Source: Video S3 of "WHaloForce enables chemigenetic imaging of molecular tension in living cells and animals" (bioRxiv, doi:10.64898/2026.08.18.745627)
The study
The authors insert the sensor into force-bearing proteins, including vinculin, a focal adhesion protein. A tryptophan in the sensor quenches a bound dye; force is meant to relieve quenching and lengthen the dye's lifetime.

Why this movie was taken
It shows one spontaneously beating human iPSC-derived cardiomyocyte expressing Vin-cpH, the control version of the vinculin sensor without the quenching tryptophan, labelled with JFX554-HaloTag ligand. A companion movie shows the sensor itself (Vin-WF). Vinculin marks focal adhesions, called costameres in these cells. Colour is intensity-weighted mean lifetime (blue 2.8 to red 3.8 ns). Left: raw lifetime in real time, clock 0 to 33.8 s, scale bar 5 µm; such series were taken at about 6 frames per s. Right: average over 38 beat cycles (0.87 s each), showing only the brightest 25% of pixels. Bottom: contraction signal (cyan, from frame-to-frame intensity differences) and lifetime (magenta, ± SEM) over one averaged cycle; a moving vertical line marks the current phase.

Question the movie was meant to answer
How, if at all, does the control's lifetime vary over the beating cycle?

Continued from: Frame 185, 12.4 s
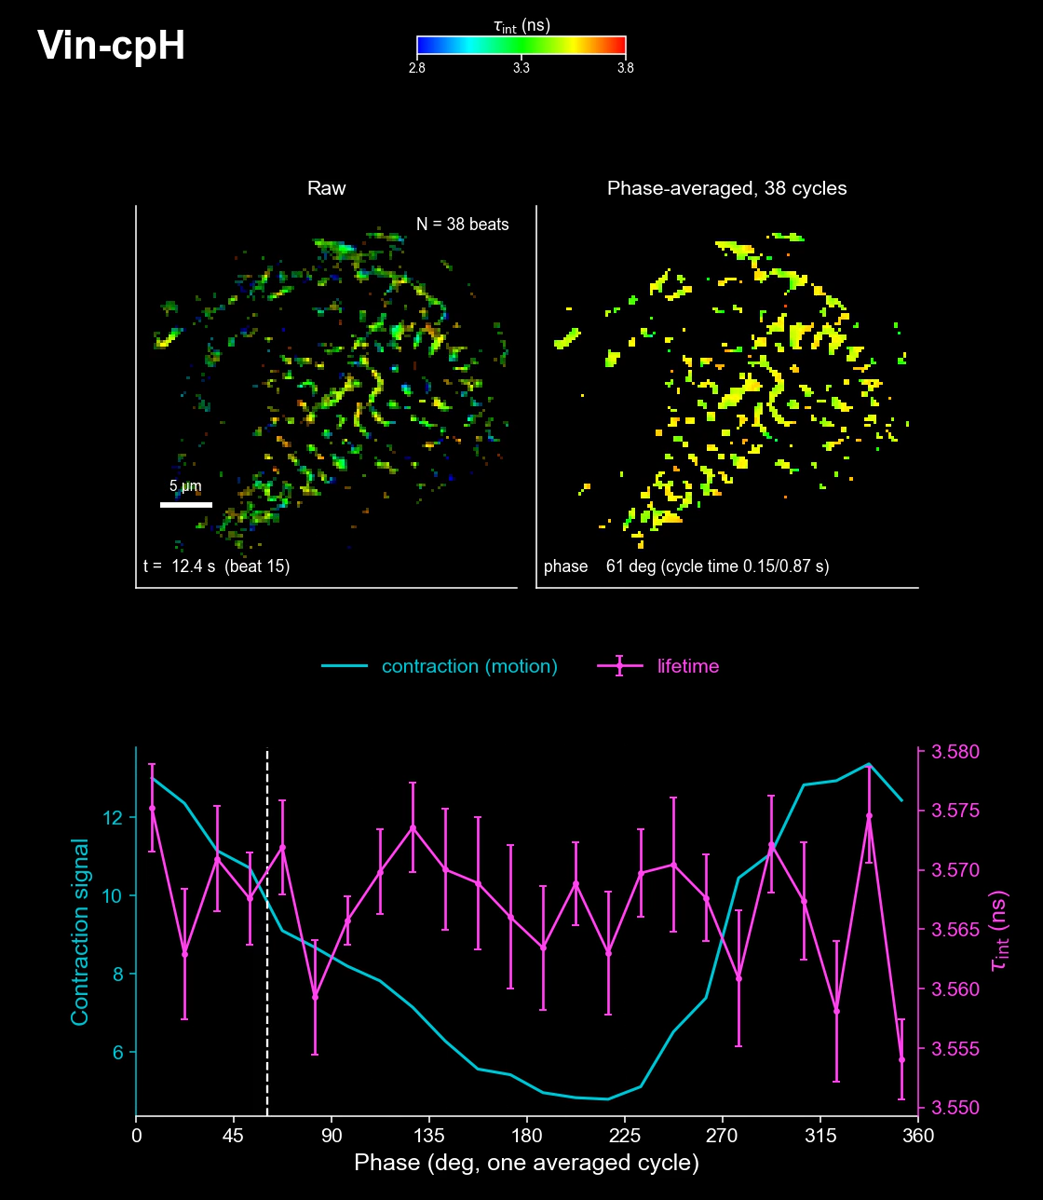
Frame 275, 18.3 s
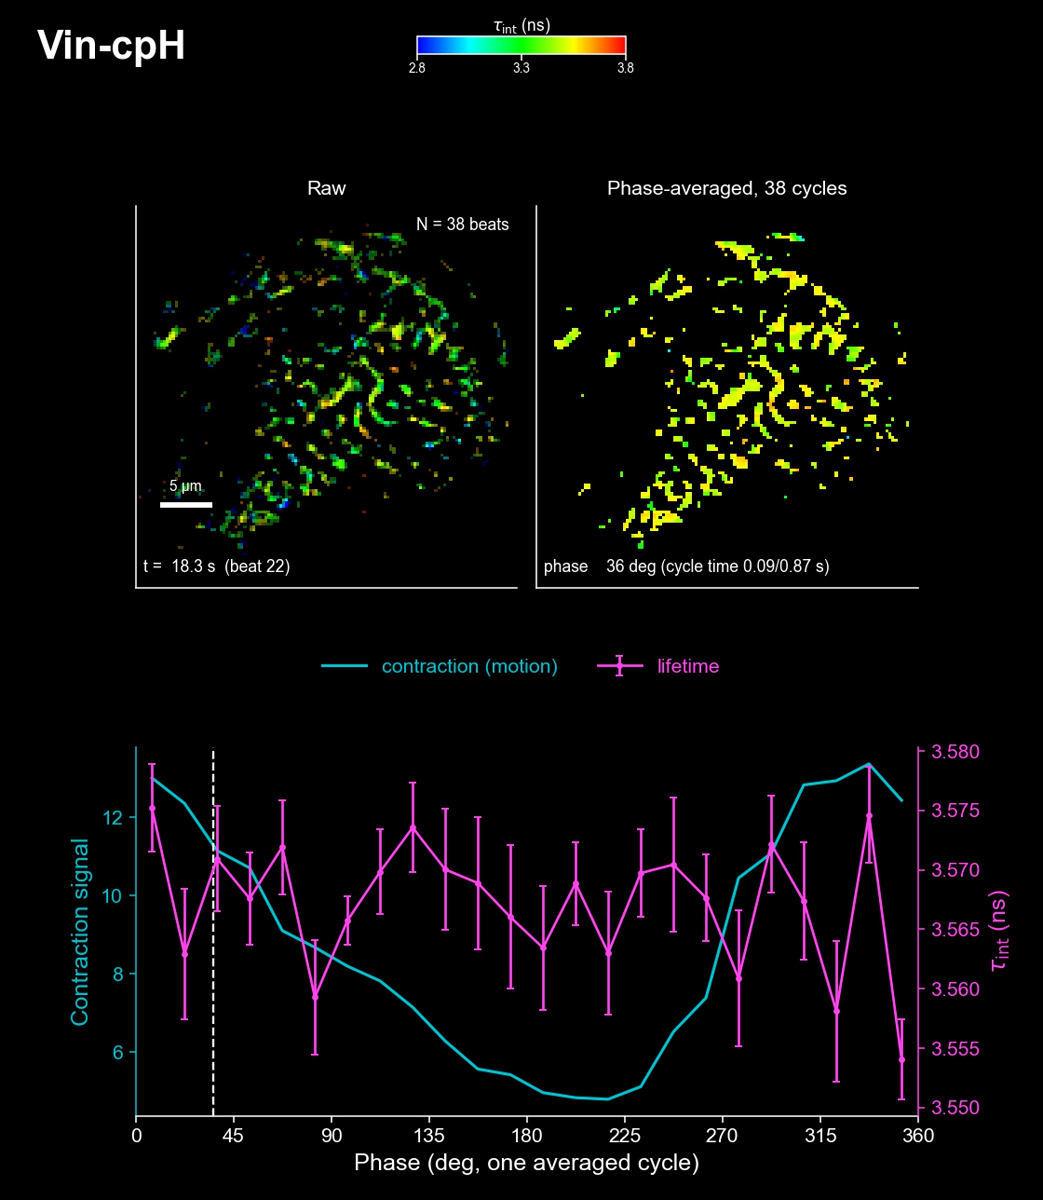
The cell keeps contracting and relaxing on the same grip: about seven more beats leave the central ribs, upper-edge band and outlying left adhesion in place, with no clear growth, loss or slippage. The costameres are probably absorbing each beat as a small recoverable deformation.

One beat is spread over successive images here. The lower lobe starts inward at 17.6 s; by 17.8 s the upper edge has moved in by about half a micrometre and the left adhesion has begun to shift outward; at 18.0 s the lobe has recovered while the left adhesion is farthest out; by 18.1 s all are back at rest. Much of the apparent lead of the lobe could come from line-by-line scanning, so it does not prove a travelling contraction. The excursion comes about 6.1 s, or seven cycles, after the one near 11.8 s, which supports a regular rhythm without relying on the printed beat number.

The control dye shows no clear drift. The left adhesion reads long at its farthest point this time, where it read short a few beats ago, and adhesions around the central ribs read short at 17.6 s and longer by 17.8 s without a matching change in the average. Both fit photon noise rather than load.

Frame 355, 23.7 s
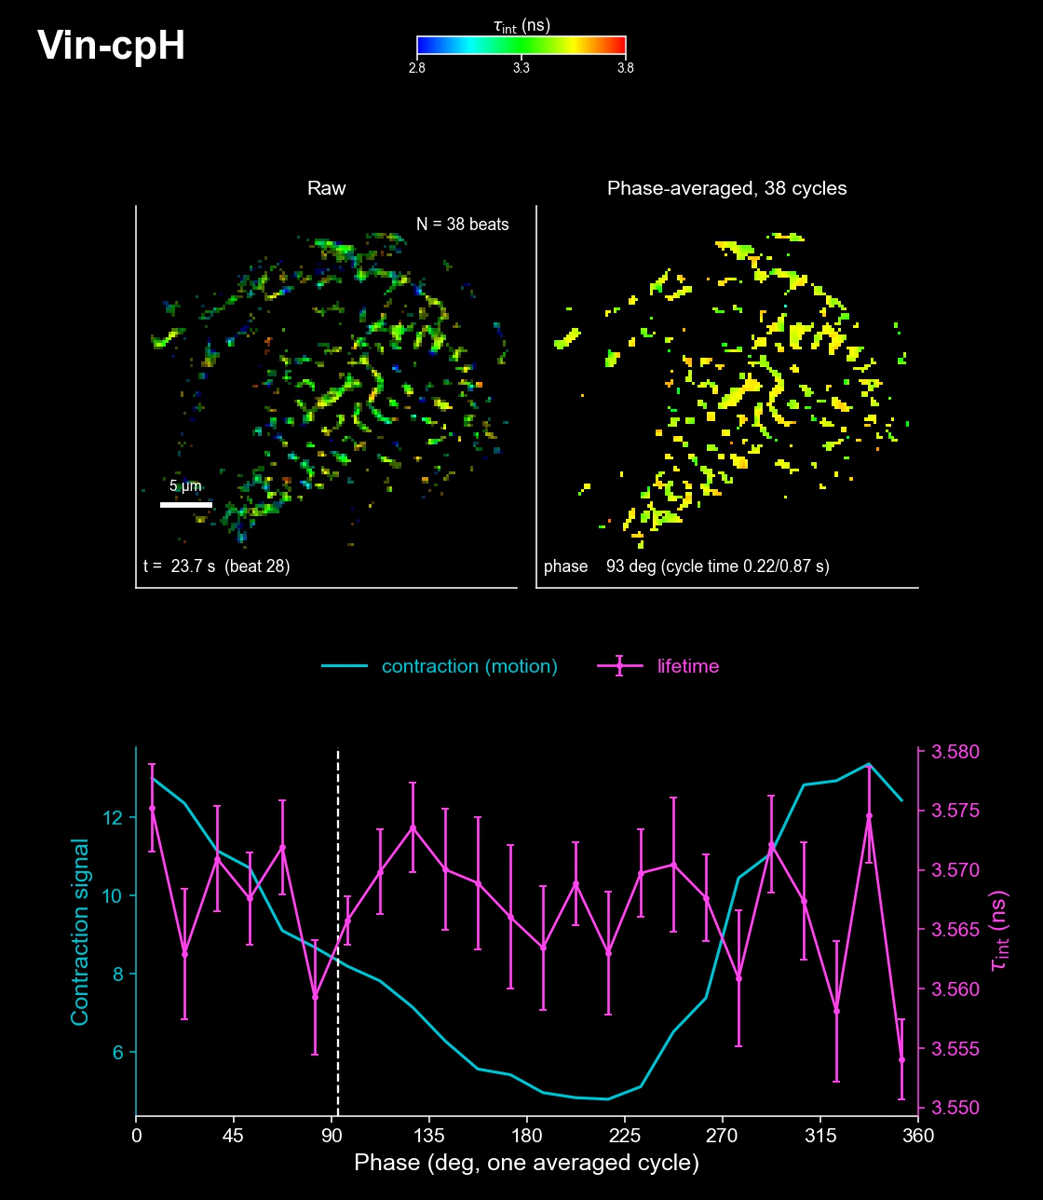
The cell still beats on an essentially unchanged grip: after about six more cycles its central ribs, upper-edge band and outlying left adhesion persist, with no clear growth, loss or slippage. Costameres probably keep taking up each beat as a small reversible deformation. In the beat around 23 s the lower lobe is pulled inward first, the upper edge follows at 23.0 s, and all have recovered by 23.4 s; the left adhesion, faint here, is displaced outward through the same contraction. At 23.7 s the next beat is starting, with the lower lobe already drawn about 0.3 µm toward the cell body.

The control dye shows no clear drift. The upper-edge band beside the central ribs reads short at 23.0 s and longer by 23.2 s, with no matching swing in the average, which again fits noise better than load on vinculin.

Photon scatter may not explain everything: even the bright central ribs often read shorter live than in the averaged map. Background or low-count bias could cause that offset, so the beat-to-beat comparison is safer than absolute values.

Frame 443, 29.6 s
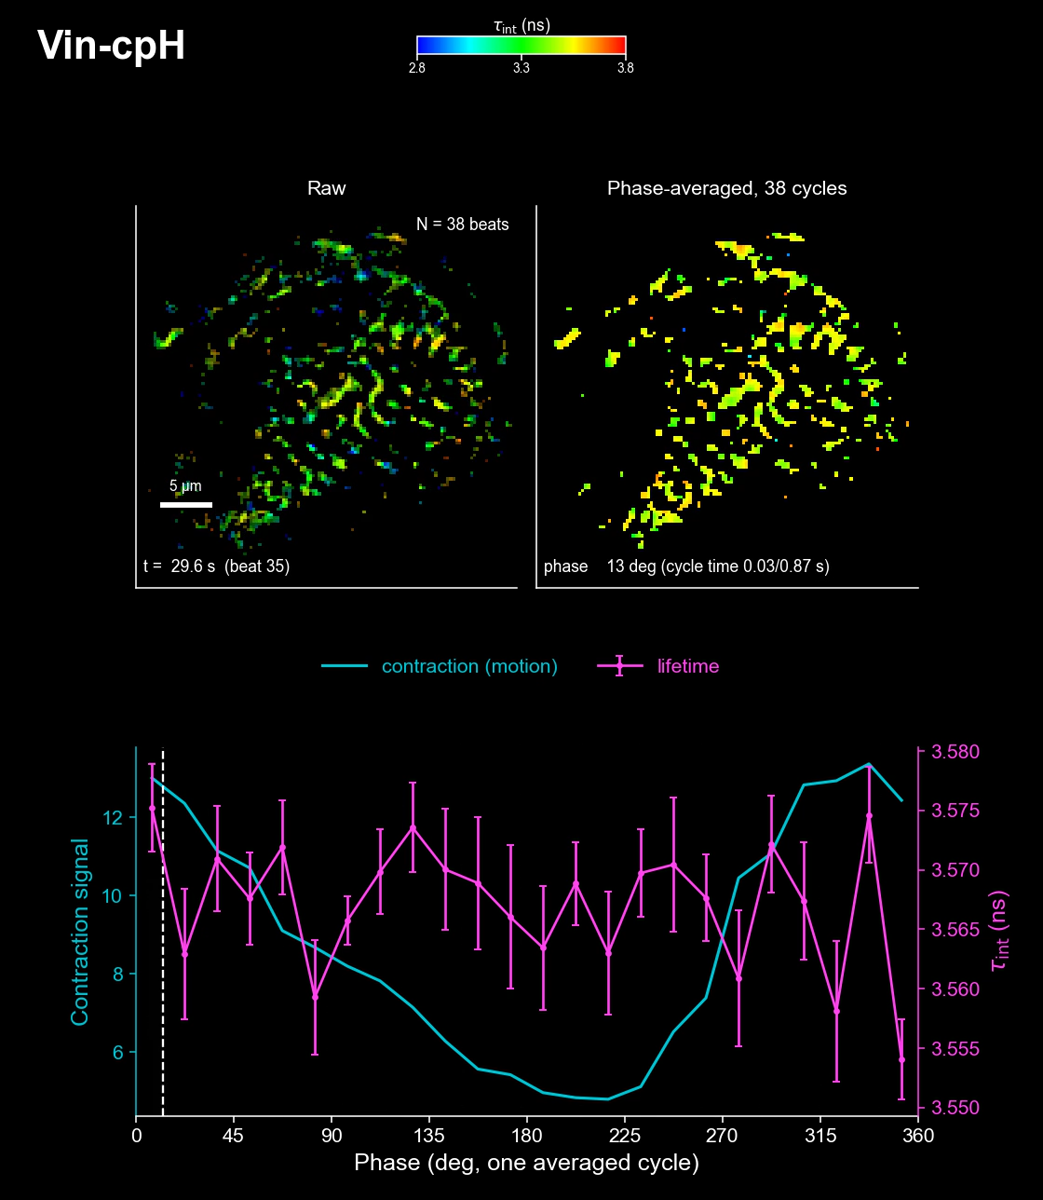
The cell is still beating on the same grip after about seven more cycles and is at rest between contractions at 29.6 s. Its central ribs, upper-edge band and outlying left adhesion persist, with no clear growth, loss or net slippage, and adhesion signal shows no obvious dimming. The costameres therefore seem to keep a steady pool of labelled vinculin, recovering their shape after each pull, though bound molecules may be exchanging.

The control dye shows no clear drift. Its averaged pixels look more mixed at 13° than at 93°, yet the whole-cell lifetime differs by less than 0.01 ns. Faster motion, shifting adhesions across pixels, could cause that; so could sparse sampling.

The sampling is thin even with 38 beats: about 6 frames per second for 34 s, divided among 24 phase points, gives only eight or nine frames per point. The SEMs are therefore uncertain, making the abrupt jump at the cycle boundary weaker evidence for a response to load.

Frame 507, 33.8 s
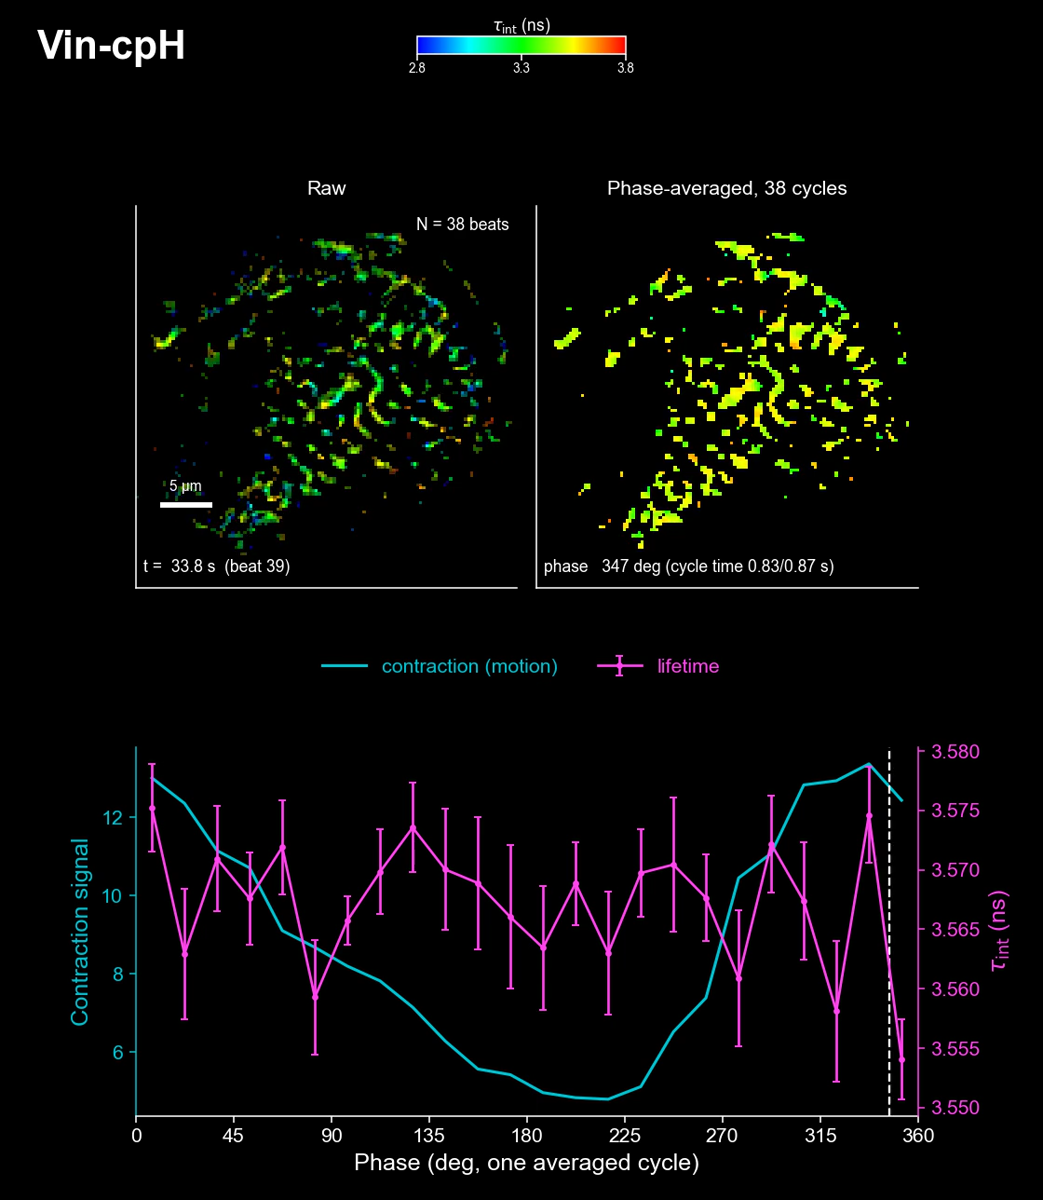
The cell ends the recording at rest, still on the grip it started with. About five more cycles leave the central ribs, upper-edge band and outlying left adhesion in place. Resting adhesion positions differ by less than 0.1 µm from those early in the recording, although contraction displaces the lobe, upper edge and left adhesion by about half a micrometre. Its adhesions have thus carried roughly 38 beats without visible rebuilding or net slippage.

The control's answer is essentially flat: motion changes nearly threefold per cycle, while lifetime stays within 3.554–3.575 ns (about 0.6%) without a wave that follows it. Vinculin is probably loaded and unloaded here too, but without the tryptophan the dye cannot report it.

The low value near 352° may be partly local, since at 347° a few averaged adhesions along the upper right edge read shorter while the central ribs hold. Other regions swing by as much at other phases, including the lower lobe in the quiet phase, so scatter is the simpler explanation.

For Vin-WF, a convincing force signal should be a smooth wave of more than about 0.01 ns, beyond what this scatter can imitate. This is one cell, and averaging could hide small opposing local changes.

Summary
This cardiomyocyte beats against costameres, where integrin and talin connect the membrane to the contractile apparatus and vinculin reinforces the link to actin. Shortening should pull on vinculin, but the control dye has no tryptophan to quench it, so it should not report that pull.

The cell beat about every 0.87 s, near 69 beats per minute. In each beat the lower lobe is drawn about half a micrometre toward the cell body and the upper edge and right flank move inward by a similar amount, while the central ribs shift by less than 0.2 µm. The outlying left adhesion is displaced outward during the same contraction and returns inward to rest. Adhesions spend about half of each cycle or more in the resting position, so the quiet phase near 217° is probably diastole. The recording starts at rest while the averaged cycle starts near peak motion, so the two maps play about half a cycle out of step.

The central ribs, upper-edge band and left adhesion persist from 0.0 through 33.8 s, with resting positions unchanged to within 0.1 µm and no clear lifetime drift. Costameres therefore probably deform elastically and recover with each beat.

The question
The control's lifetime shows no resolved variation with the beat. Its 24 phase points average about 3.567 ns and span 3.554–3.575 ns. They scatter by about 0.005 ns, close to their error bars, while motion changes nearly threefold. The best-fitting once-per-beat wave is only about 0.002 ns peak to trough, no more than shuffled points give. The live images agree: their mean lifetime has no component at the beat rate, and the left adhesion reads the same, on average, displaced or at rest.

The movie answers clearly for a smooth, cell-wide change: a wave of about 0.01 ns peak to trough should have stood out. The companion Vin-WF cell shows that the method can catch one, since its plotted lifetime swings smoothly by about 0.04 ns per beat. It is longest near the quiet phase and shortest as movement builds, so what sets the sign of that signal still needs explaining. For brief or local changes the control answers only partly: the jump near 352° remains unexplained, and this is one cell.

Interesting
1. The cell does not relax evenly. Lower-lobe adhesions stay displaced for about 0.2 s, those on the upper edge and left for about 0.4 s. The apparent earlier start of the lobe, about 0.1 s, is what line-by-line scanning would produce, so it is no evidence for a travelling contraction; the longer hold is more than scanning explains. The upper region may relax later, or be pulled by something outside the field, such as a neighbour, which could also draw the left adhesion outward. Faster imaging with calcium and traction force would separate these.

2. The vinculin pattern survives about 38 beats. The scaffold may be stable while its molecules exchange, or the molecules themselves may stay bound. In cultured epithelial-type and bone cancer cells about 40% of vinculin stays bound for over half an hour (PMC6639384), but turnover is unseen here. FRAP with and without a myosin inhibitor such as mavacamten would test whether beating changes it.

3. Vinculin forms irregular streaks and curved ribs instead of evenly spaced rows, which could reflect the immature, misaligned myofibrils common in iPSC-derived cardiomyocytes. Some outer streaks may be peripheral focal adhesions, which differ from costameres in running along the myofibrils rather than across them (PMC9663467). This is a tentative reading, since sarcomeres are unlabelled. Co-imaging α-actinin, and repeating in cells matured on patterned substrates, would show whether the ribs follow Z-discs.

